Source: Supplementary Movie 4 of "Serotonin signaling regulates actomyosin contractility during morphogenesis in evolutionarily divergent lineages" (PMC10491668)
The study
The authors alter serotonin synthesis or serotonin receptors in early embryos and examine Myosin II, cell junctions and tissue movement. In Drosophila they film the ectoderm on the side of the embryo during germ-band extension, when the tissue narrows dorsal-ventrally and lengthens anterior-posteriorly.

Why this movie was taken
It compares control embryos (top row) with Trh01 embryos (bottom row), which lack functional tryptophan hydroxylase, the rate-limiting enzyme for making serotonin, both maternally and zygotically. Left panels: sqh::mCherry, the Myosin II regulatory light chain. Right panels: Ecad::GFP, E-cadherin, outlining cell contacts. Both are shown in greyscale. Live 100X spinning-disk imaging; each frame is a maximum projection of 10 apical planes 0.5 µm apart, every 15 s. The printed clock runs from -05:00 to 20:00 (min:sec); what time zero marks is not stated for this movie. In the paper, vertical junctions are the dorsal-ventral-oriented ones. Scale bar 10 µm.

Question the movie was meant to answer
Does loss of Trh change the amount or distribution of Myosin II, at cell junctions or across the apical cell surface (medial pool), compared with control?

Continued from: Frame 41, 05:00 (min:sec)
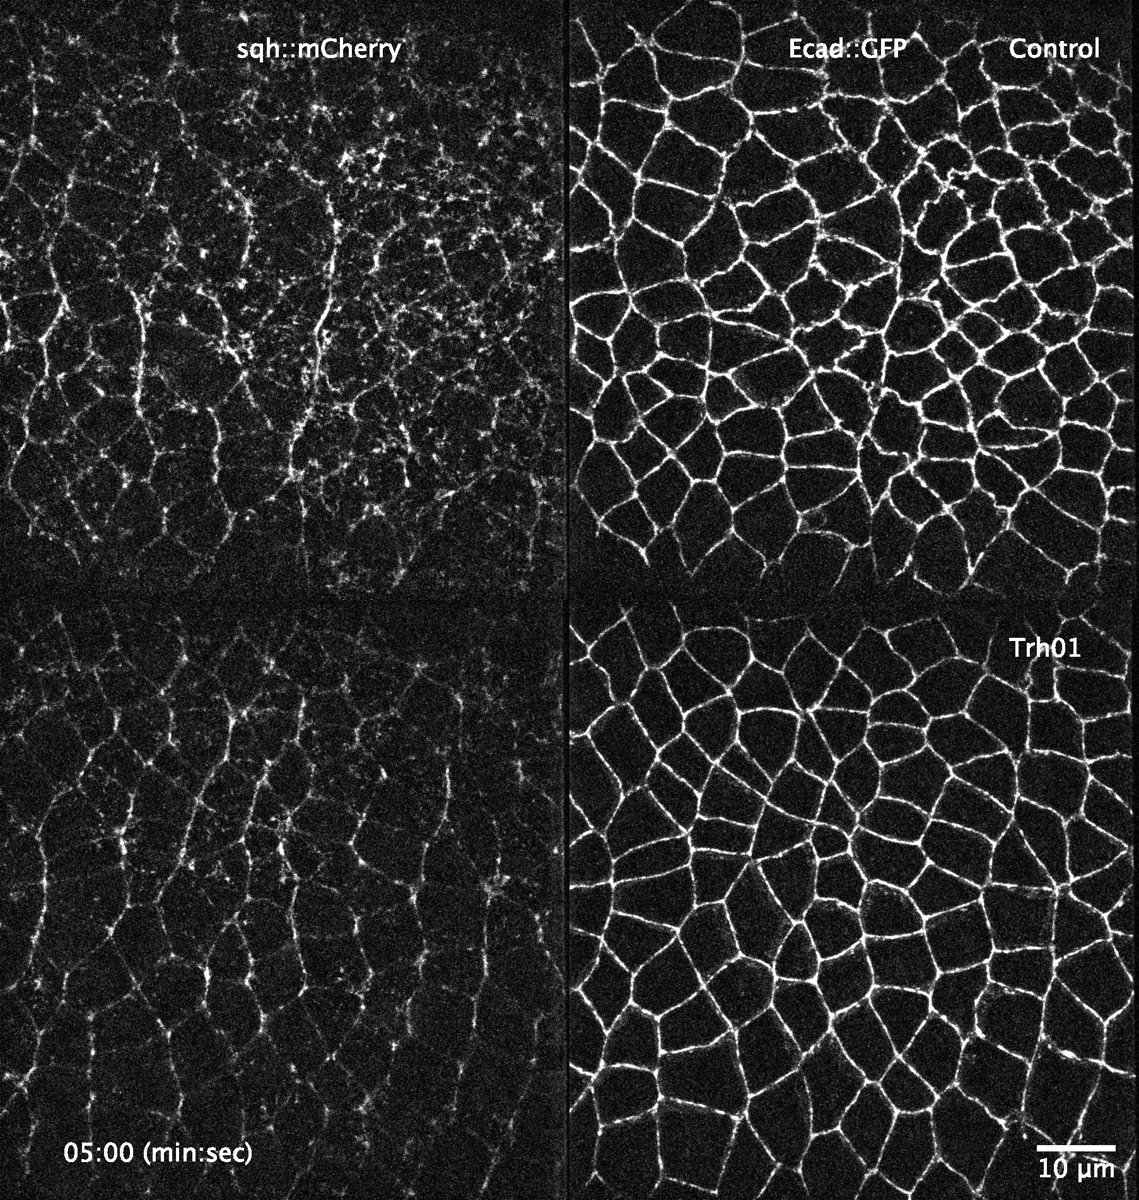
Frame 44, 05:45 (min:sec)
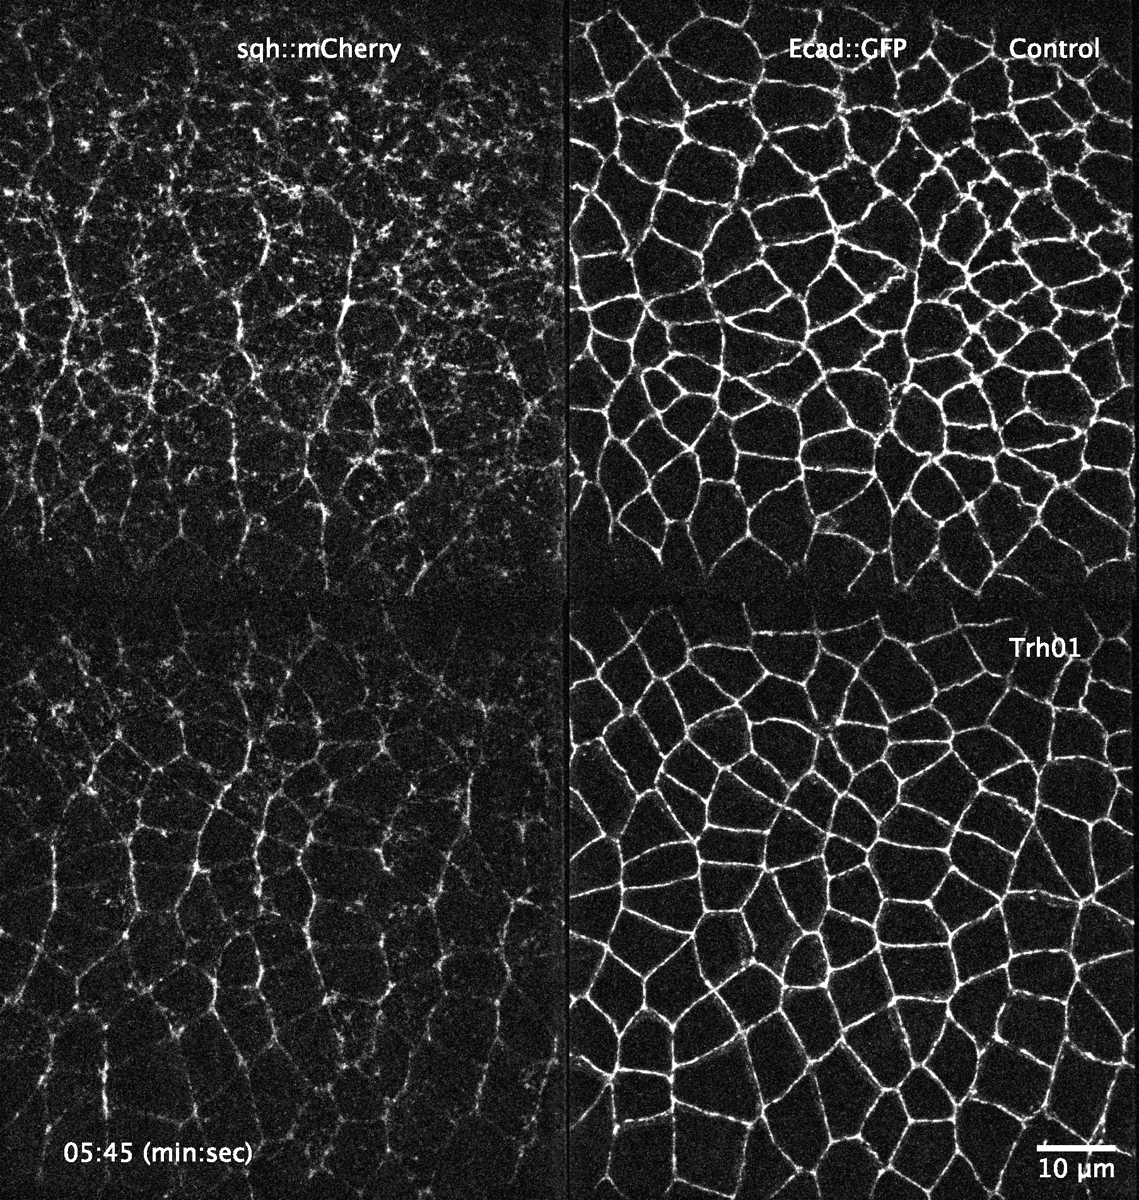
The control ectoderm now assembles medial myosin over a wider area. Sqh foci and short filaments, until now densest over the small cells, appear across neighbouring dorsal apices toward the slower-moving end of the field, mostly within the last 30 s. Whole-field sqh brightness also fluctuates, so this spread needs to persist before it counts as sustained recruitment. Vertical cables remain distinct within the meshwork.

The jagged mid-field control cell becomes smoother while a contact of its dorsal neighbour becomes zigzag. Deformation thus passes between adjacent cells within 45 s, again favouring local, reversible pulling over junction loss.

Trh01 gains a small medial cluster dorsally, but most of its apices stay sparse and sqh remains mainly in vertical lines. Where several Trh01 contacts converge, sqh weakens although the vertex has not resolved, so any neighbour exchange there is unfinished.

Both sheets move farther at one end than the other (roughly 1–3 µm in each), so tissue stretching is probably not specific to Trh01.

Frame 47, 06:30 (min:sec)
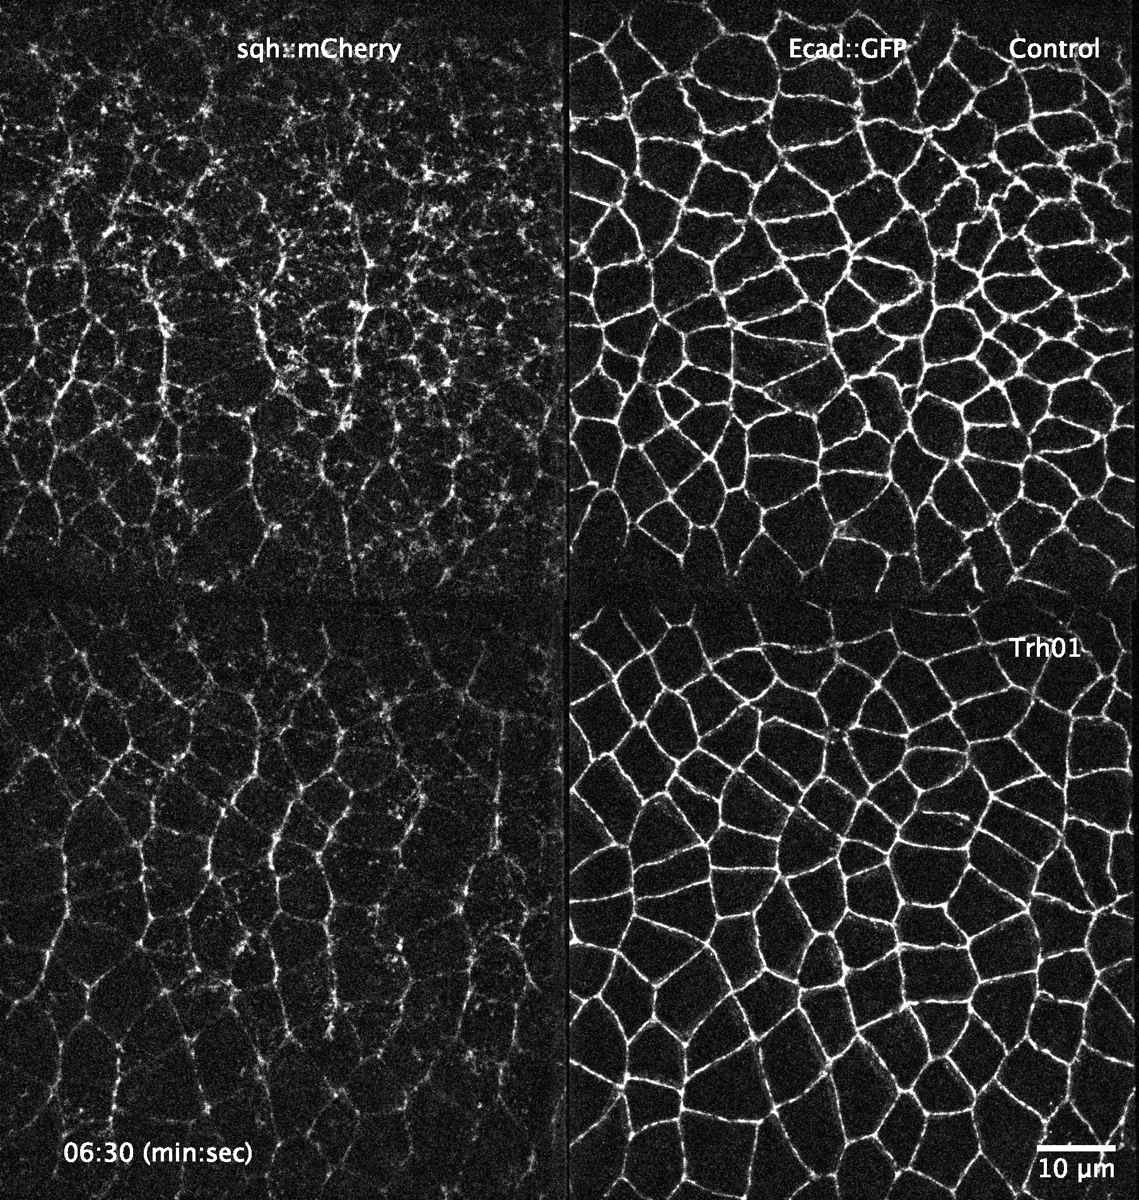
The wider medial myosin network in the control ectoderm persists, so the spread noted at 05:45 now looks like sustained recruitment rather than flicker. Sqh foci and filaments keep reorganising over apices toward the slower-moving end, while bright vertical stretches remain mid-field. Among the small dorsal cells, E-cadherin contacts fold more deeply over these 45 s but stay continuous, consistent with medial pulls shortening the apex faster than membrane is removed, though membrane slack could contribute.

Control dorsal vertices shift almost 2 µm ventrally, against well under 1 µm further ventrally. The sheet is therefore narrowing dorsal-ventrally here, as convergent extension requires.

In Trh01, the dorsal medial cluster fades and small foci appear over more ventral cells, so pulses still start but remain isolated. Thin vertical cables and smooth contacts persist. Trh01 contacts move about 1.3 µm at one end and nearly 3 µm at the other, close to the control, so extension continues with little medial myosin; outside pull may contribute.

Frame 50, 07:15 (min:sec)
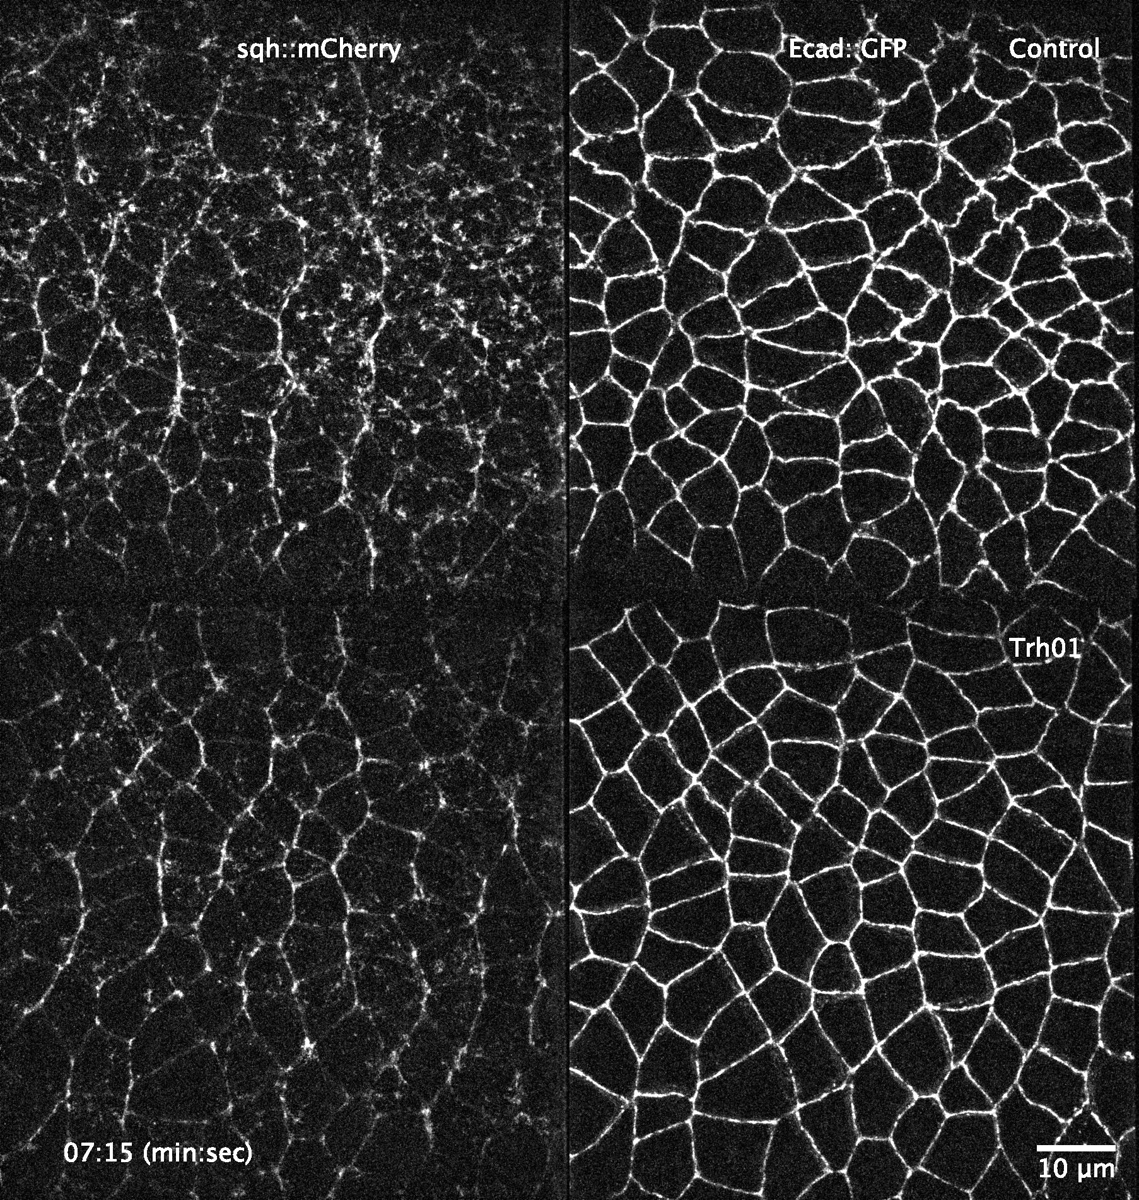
The control ectoderm concentrates a strong medial contractile phase in a patch of mid-field cells. Between 06:30 and 07:00, sqh foci become dense over the small apices lying between two vertical cables, and remain abundant at 07:15. E-cadherin contacts of these same cells crumple further and some apices look compressed, so medial myosin is probably pulling their perimeter inward. More dorsal cells also stay folded, consistent with excess membrane being removed slowly, though slack remains possible. The flanking cables persist, so both myosin pools act side by side.

Trh01 shows no comparable patch: sqh gathers into scattered speckles and a compact ventral focus, while thin vertical lines persist and contacts stay smooth. It nevertheless completes a neighbour exchange: where one vertical contact had vanished by 05:45, the cells dorsal and ventral of it now share a new contact almost 4 µm long.

Contacts move roughly 1–3 µm along the anterior-posterior axis in the control and 1.5–2.5 µm in Trh01. In both, dorsal vertices shift ventrally more than ventral ones, so Trh01 probably also narrows despite weak medial myosin; pull from outside the field could contribute.

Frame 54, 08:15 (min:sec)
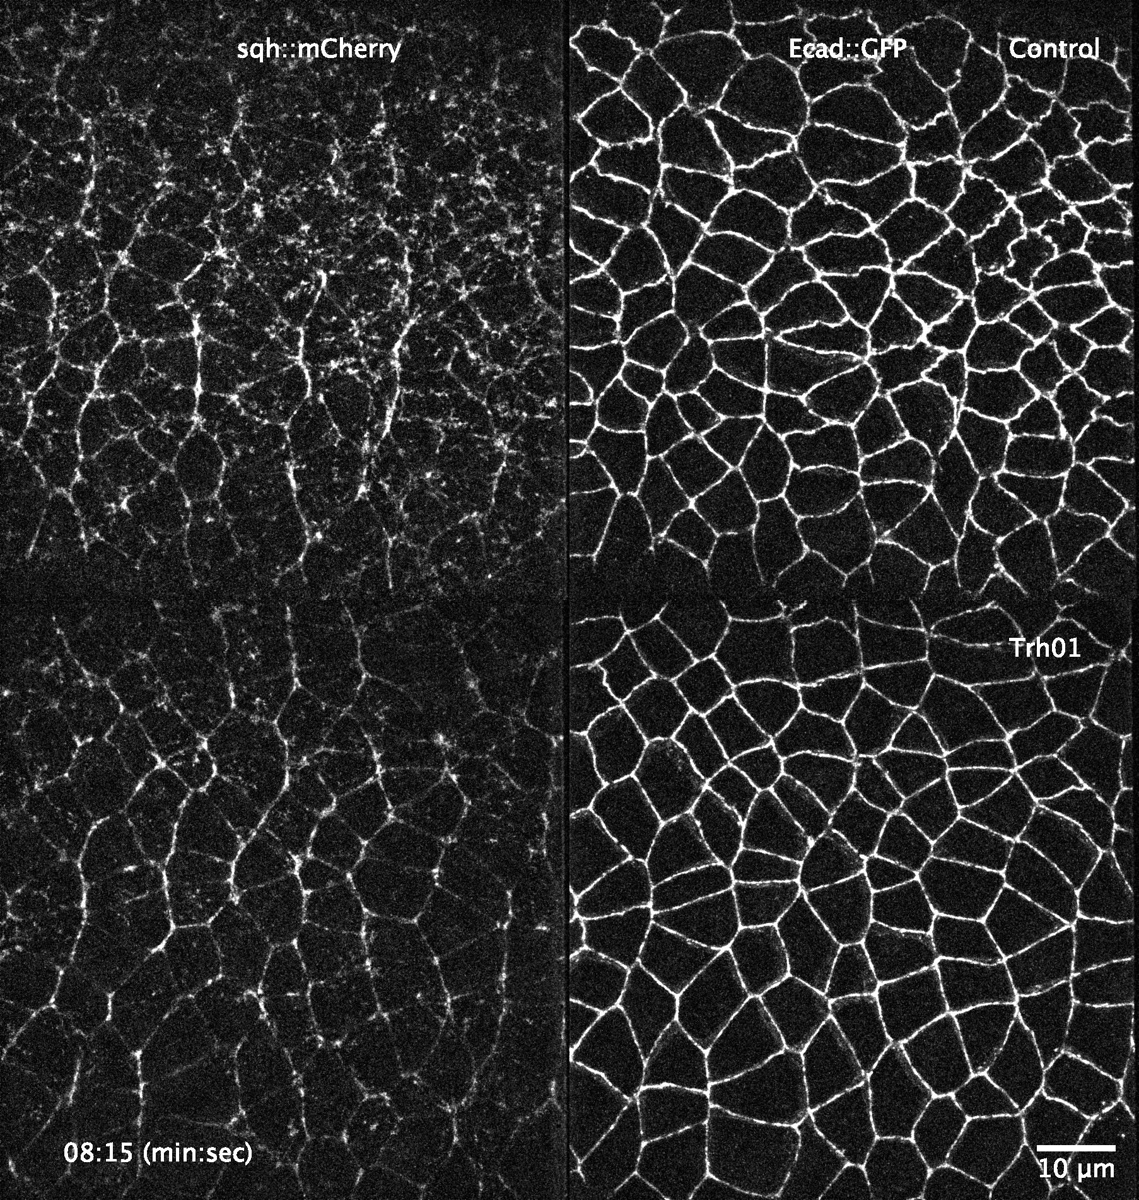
The control ectoderm pulses out of phase in neighbouring regions. Medial sqh over dorsal apices at the slower-moving end drops by more than half within about 30 s, while dense foci persist over the small cells at the faster-moving end, easing only slightly from their level at 07:30–07:45. E-cadherin contacts of these small dorsal cells are now most convoluted, under abundant local myosin, so continuing uneven medial pulling is enough to explain their folding here. The compressed mid-field apices also remain jagged. In contrast, a vertical contact beneath a bright sqh cable stays straight, suggesting tension, without clearly shortening over this minute. Another control vertical contact has shrunk away and a new contact over 1.5 µm long has opened in its place, completing a neighbour exchange.

Trh01 again starts only weak, scattered medial foci: its compact ventral focus disperses and no meshwork follows. Sqh still lines vertical contacts, including one ending where several E-cadherin contacts converge, so polarised junctional contractility probably continues. Smooth contacts fit its low medial load.

Contacts travel about 2–3 µm along the anterior-posterior axis in the control and 1–3 µm in Trh01; outside forces may contribute to both.

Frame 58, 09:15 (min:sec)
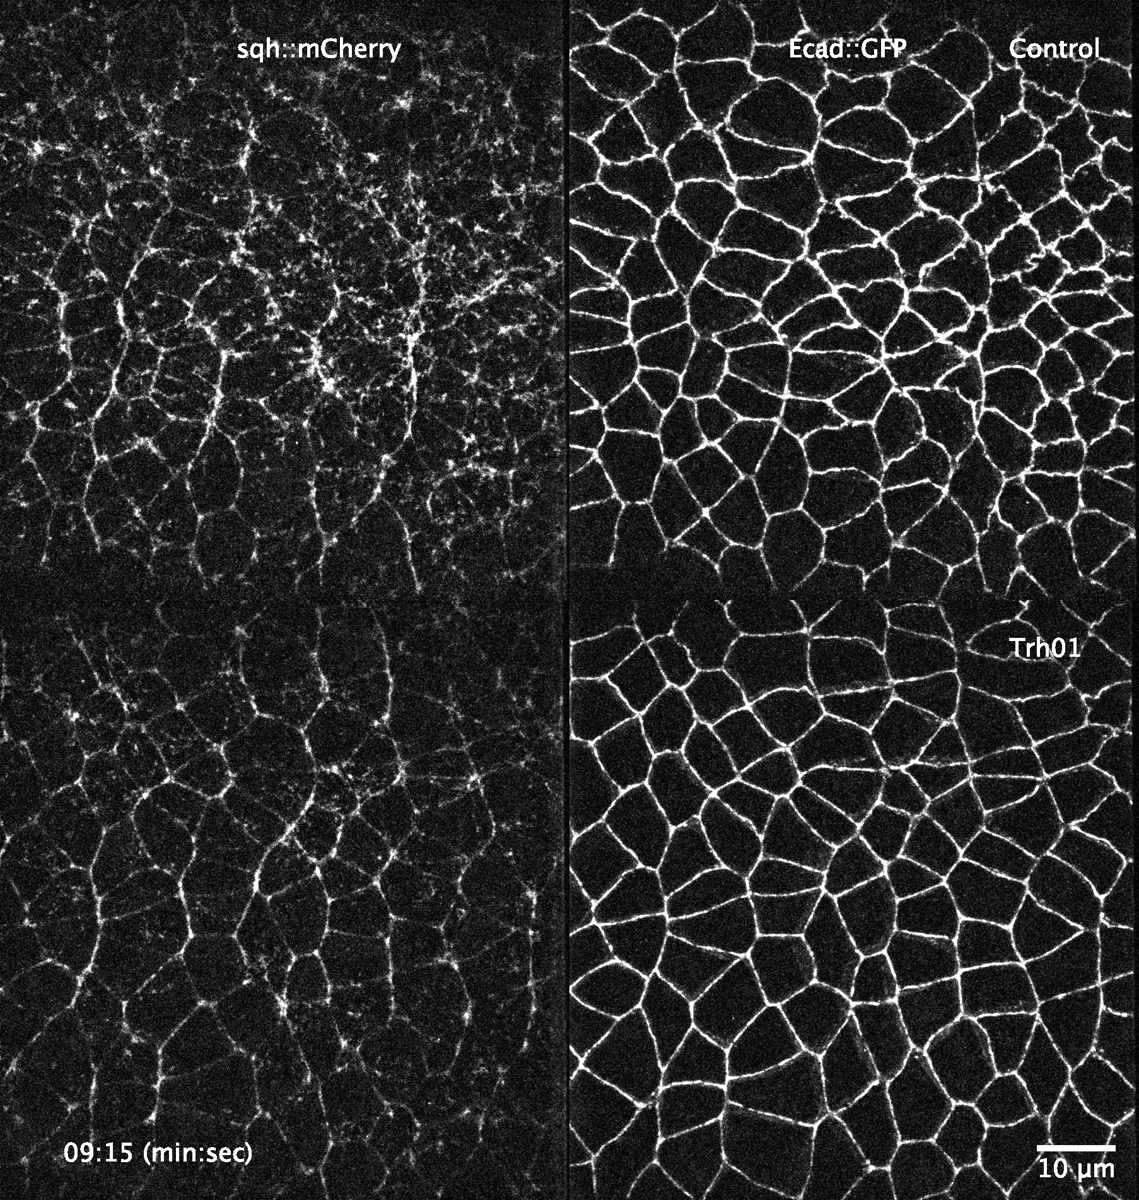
The control ectoderm re-engages medial myosin where it had thinned, so that thinning was probably a trough in pulsing. Over dorsal apices at the slower-moving end, sqh foci are lowest at 08:15–08:30 and then increase about threefold by 09:15. At the faster-moving end they dip briefly around 09:00 and recover within 15 s, so neighbouring regions keep pulsing on different schedules. One cable also gathers a dense cluster beside the still-compressed small cells. The most convoluted dorsal contacts partly smooth out by 09:15, while a mid-field contact that was nearly straight buckles into a sharp notch, mostly within the last 15–30 s. Folding is therefore slow but recoverable, and new folds form where local load changes. The straight contact under the bright cable travels with the sheet and shortens slightly at most.

Trh01 keeps sqh on thin vertical cables, and only a small speckled cluster appears over mid-field apices, leaving contacts mostly smooth.

Tracked contacts move about 2 µm along the anterior-posterior axis in the control and nearly 3 µm in Trh01. The control flow has slowed while its medial network stays strong, so flow does not simply follow medial myosin level; pull from outside the field may contribute.

